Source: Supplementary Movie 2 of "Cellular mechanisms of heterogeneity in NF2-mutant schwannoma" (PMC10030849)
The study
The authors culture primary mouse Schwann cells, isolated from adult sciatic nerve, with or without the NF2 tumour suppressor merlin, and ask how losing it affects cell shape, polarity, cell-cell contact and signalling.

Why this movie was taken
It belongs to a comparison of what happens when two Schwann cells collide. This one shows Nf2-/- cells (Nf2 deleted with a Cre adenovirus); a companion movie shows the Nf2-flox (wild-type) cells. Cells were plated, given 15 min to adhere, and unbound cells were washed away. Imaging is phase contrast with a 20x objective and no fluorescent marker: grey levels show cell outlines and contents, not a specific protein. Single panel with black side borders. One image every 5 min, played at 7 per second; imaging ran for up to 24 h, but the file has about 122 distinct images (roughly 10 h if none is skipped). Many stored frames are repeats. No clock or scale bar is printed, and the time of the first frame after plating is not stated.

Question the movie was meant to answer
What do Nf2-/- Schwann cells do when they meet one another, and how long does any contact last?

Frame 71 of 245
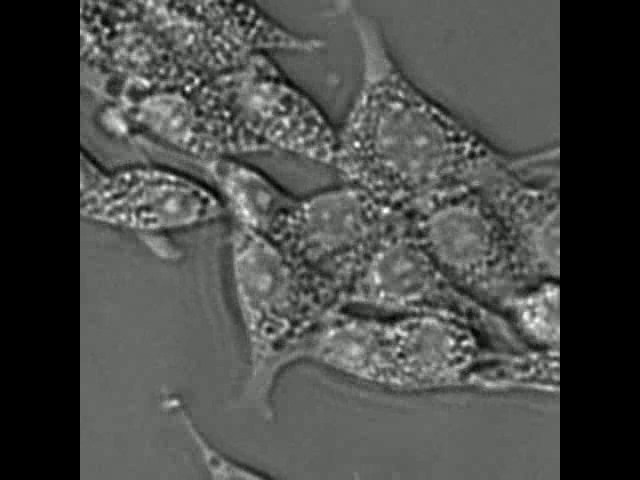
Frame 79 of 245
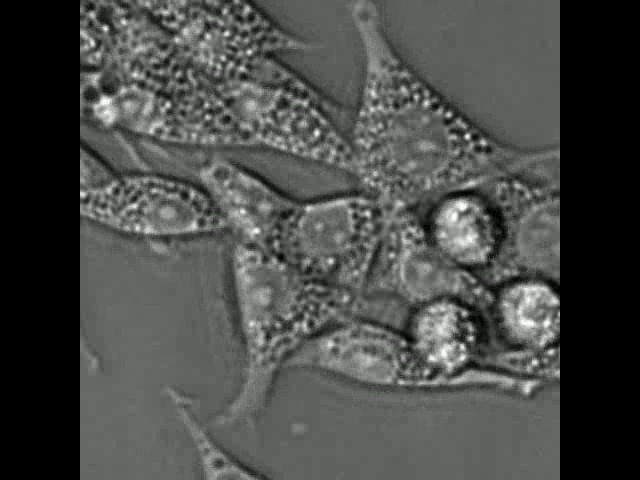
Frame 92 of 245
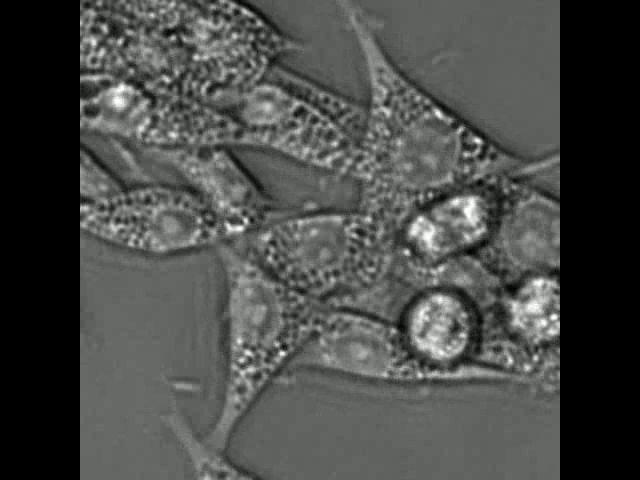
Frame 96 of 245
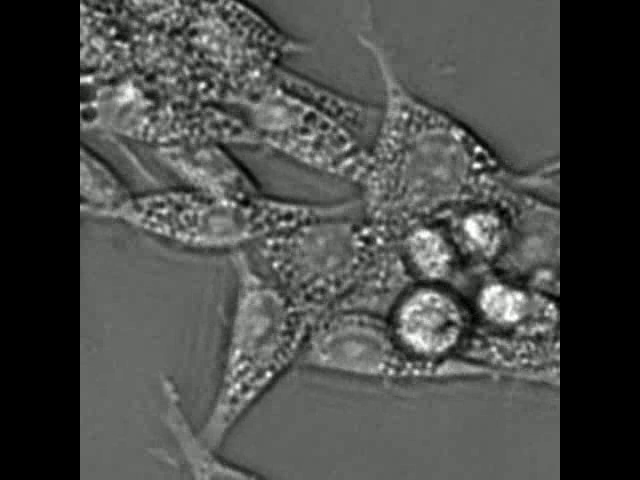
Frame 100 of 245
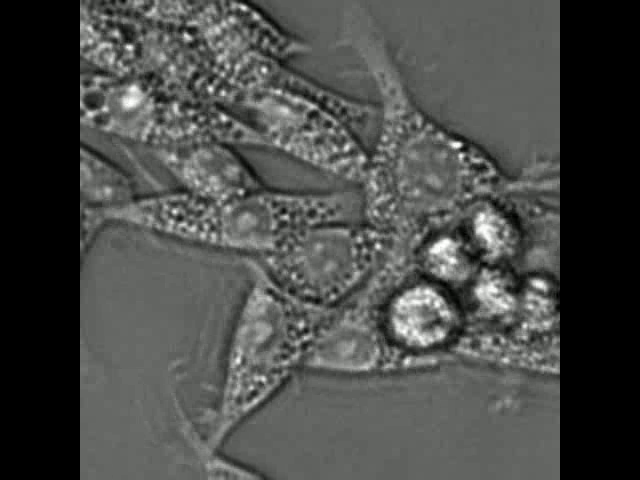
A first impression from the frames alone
The crossing cell repolarises away from its partner early but cannot let go for hours: delayed release rather than absent contact inhibition. Frames: after the first collision (about frame 21) the cell's front fills in against the group. By frames 71-79 (about 1 h after contact) it has built a new, long process from its opposite end. This process reaches the spindle cell by frames 83-90, and the nucleus later travels outward (frames 156-193). The inner link only thins to a strip and breaks near frame 208, then re-forms. Knowledge: contact inhibition of locomotion includes stopping protrusion, repolarising and separating. Inference: in this Nf2-/- cell, repolarisation may survive while junction release fails, so the two steps may be separable. The notes treat the event mainly as weakened inhibition plus a competing tether. This reading is more specific and testable.

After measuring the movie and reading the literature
Crossing cell keeps its front, then leaves late
One Schwann cell lacking the NF2 tumour suppressor joined a neighbouring group, kept pushing out roughly the way it was already heading, and pulled away only after about three hours, so the movie does not show the early reversal of polarity that was proposed.

The tests this idea needs cannot be run here: protrusion rates with and without contact, repolarisation and separation times over many collisions, and Rac or N-cadherin labels. What follows rests on one cell in one collision.

When two normal Schwann cells collide they turn and leave; cells without merlin stick. The first reader proposed that in one Nf2-/- cell the turn survives and only the letting-go fails. That needs a new front opposite the contact, and the pixels do not show one.

The file holds 58 distinct images, about 4.75 h, consistent with Fig. 2e. A slender cell leaves the upper-left cluster and meets the right-hand group at frame 19. By frame 32, +15 min, its leading end is forked: one arm joins the group, the other runs down to the group's lower lamella. The second arm is plain at frames 41-53, overlaps a neighbour at 58-66, and a process from the same corner touches the spindle cell at 79-83. Continuity through the overlap is inferred. In 6 of 6 scored images the process is nearer the incoming heading (27-51 degrees) than the old rear (127-153), and 8 px errors do not change this. The old rear narrows to a tail.

Some measurements lean the other way. In 3 of 6 images the process is slightly beyond 90 degrees from the contact; its angle to the heading is 27 degrees at frame 32 and 51 at frame 83; and the arm lengthens by 29 px between frames 45 and 83. A partial contact-guided turn therefore stays possible.

The cell does stay attached for long: the broad link goes at frames 186-190 and a gap is clear by 203, +195 to +215 min. The strip seen later belongs to a neighbour, and frame 208 is renewed contact.

A spindle cell lay ahead, advancing its own tip, and the paper reports that Nf2-/- cells extend multiple processes anyway (Fig. 1a,b). The wild-type movie also shows opposite-end protrusions and tethers, but differs in density.

The long contact is already plotted for 21 Nf2-/- cells; the figure marks another pair. Repolarisation is not scored separately in anything I read. Ordered, separable steps are known in neural crest, and adhesion and repulsion are separable in Schwann cells.

Best explanation (about 65%, inferred): a sticky, multipolar cell keeps migrating along a branch of its old front, perhaps helped by the spindle cell, and its rear releases late. The cause is untested.

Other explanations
1. Repolarisation intact, junction release delayed (first reader; about 10%). For: outward process by about 1 h, release at about 3.3 h, process pointing slightly away from the contact in 3 of 6 images. Against: not at the opposite end in 6 of 6 images, and an arm is there before f62.

2. Attraction or traction by the spindle cell (about 20% as main driver; may add to the best explanation). For: the spindle cell's own tip advances and branches near the arm at f32-79, contact at f79-83, nucleus moves out further afterwards. It fits the reader's own refutation condition of a nearby attracting cell. Against: the arm begins, and the nucleus starts outward at f66-79, before contact.

3. Baseline multipolar protrusion, unrelated to collision (overlaps with the best explanation and 2). For: Fig. 1a,b; in this movie 3 cells show bare processes before being hit or uncontacted (the crossing cell at f11-15, the upper group cell at f1-23, the spindle tip). Against: these are examples, not a rate.

4. Displacement by neighbours (about 5%). For: four cells round up or divide nearby and a group cell's nucleus comes to lie beside, then above, the crossing cell at f139-178. Against: the arm forms before the rounding at f71-76.

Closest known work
Nearest: PMC10030849 (opened), same movie and genotype. Long contact and extra processes are both reported. Left as new: only that these are not scored separately within a collision, and this movie does not establish that split.

PMC4552721 (passages opened; neural crest): repolarisation of protrusions precedes junction breakdown; blocking protrusions stops separation, and photoactivated Rac1 at the free edge raises separation in E-cadherin cells. Same: ordered, separable steps. Differs: repolarisation suffices for release there; no merlin.

PMC11052573 (abstract and passages opened; Schwann cells): N-cadherin adhesion and Slit2/3 repulsion are separable, and blocking Slit2/3 gives adherent, nonmigratory clusters. Differs: the repulsive signal is lost; merlin not tested.

PMC6589087 (passages opened): EphB2 or ERK knockdown disrupts the repulsion phase; EphB2 knockdown slows separation. Differs: fibrosarcoma-epithelial collisions.

PMC4761371 (passages opened, review): lists contact, protrusion inhibition, repolarisation and separation as four stages.

PMC4398973 (abstract only): staged haemocyte repulsion.

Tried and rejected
Automatic tracing of the arm by local texture: lost identity once it merged with neighbours, so tips were placed by hand and checked on overlays, then tested with 8 px random error and a second heading. Line kymographs: crossed by neighbours. Whole-frame drift registration: dominated by cell movement. f208 as the break: rejected, the visible strip is a neighbour's. My earlier statement that arm length shows no step is withdrawn as evidence: length falls then rises by 29 px. WT movie as a clean control: rejected, density and geometry differ and debris touches the WT cell.

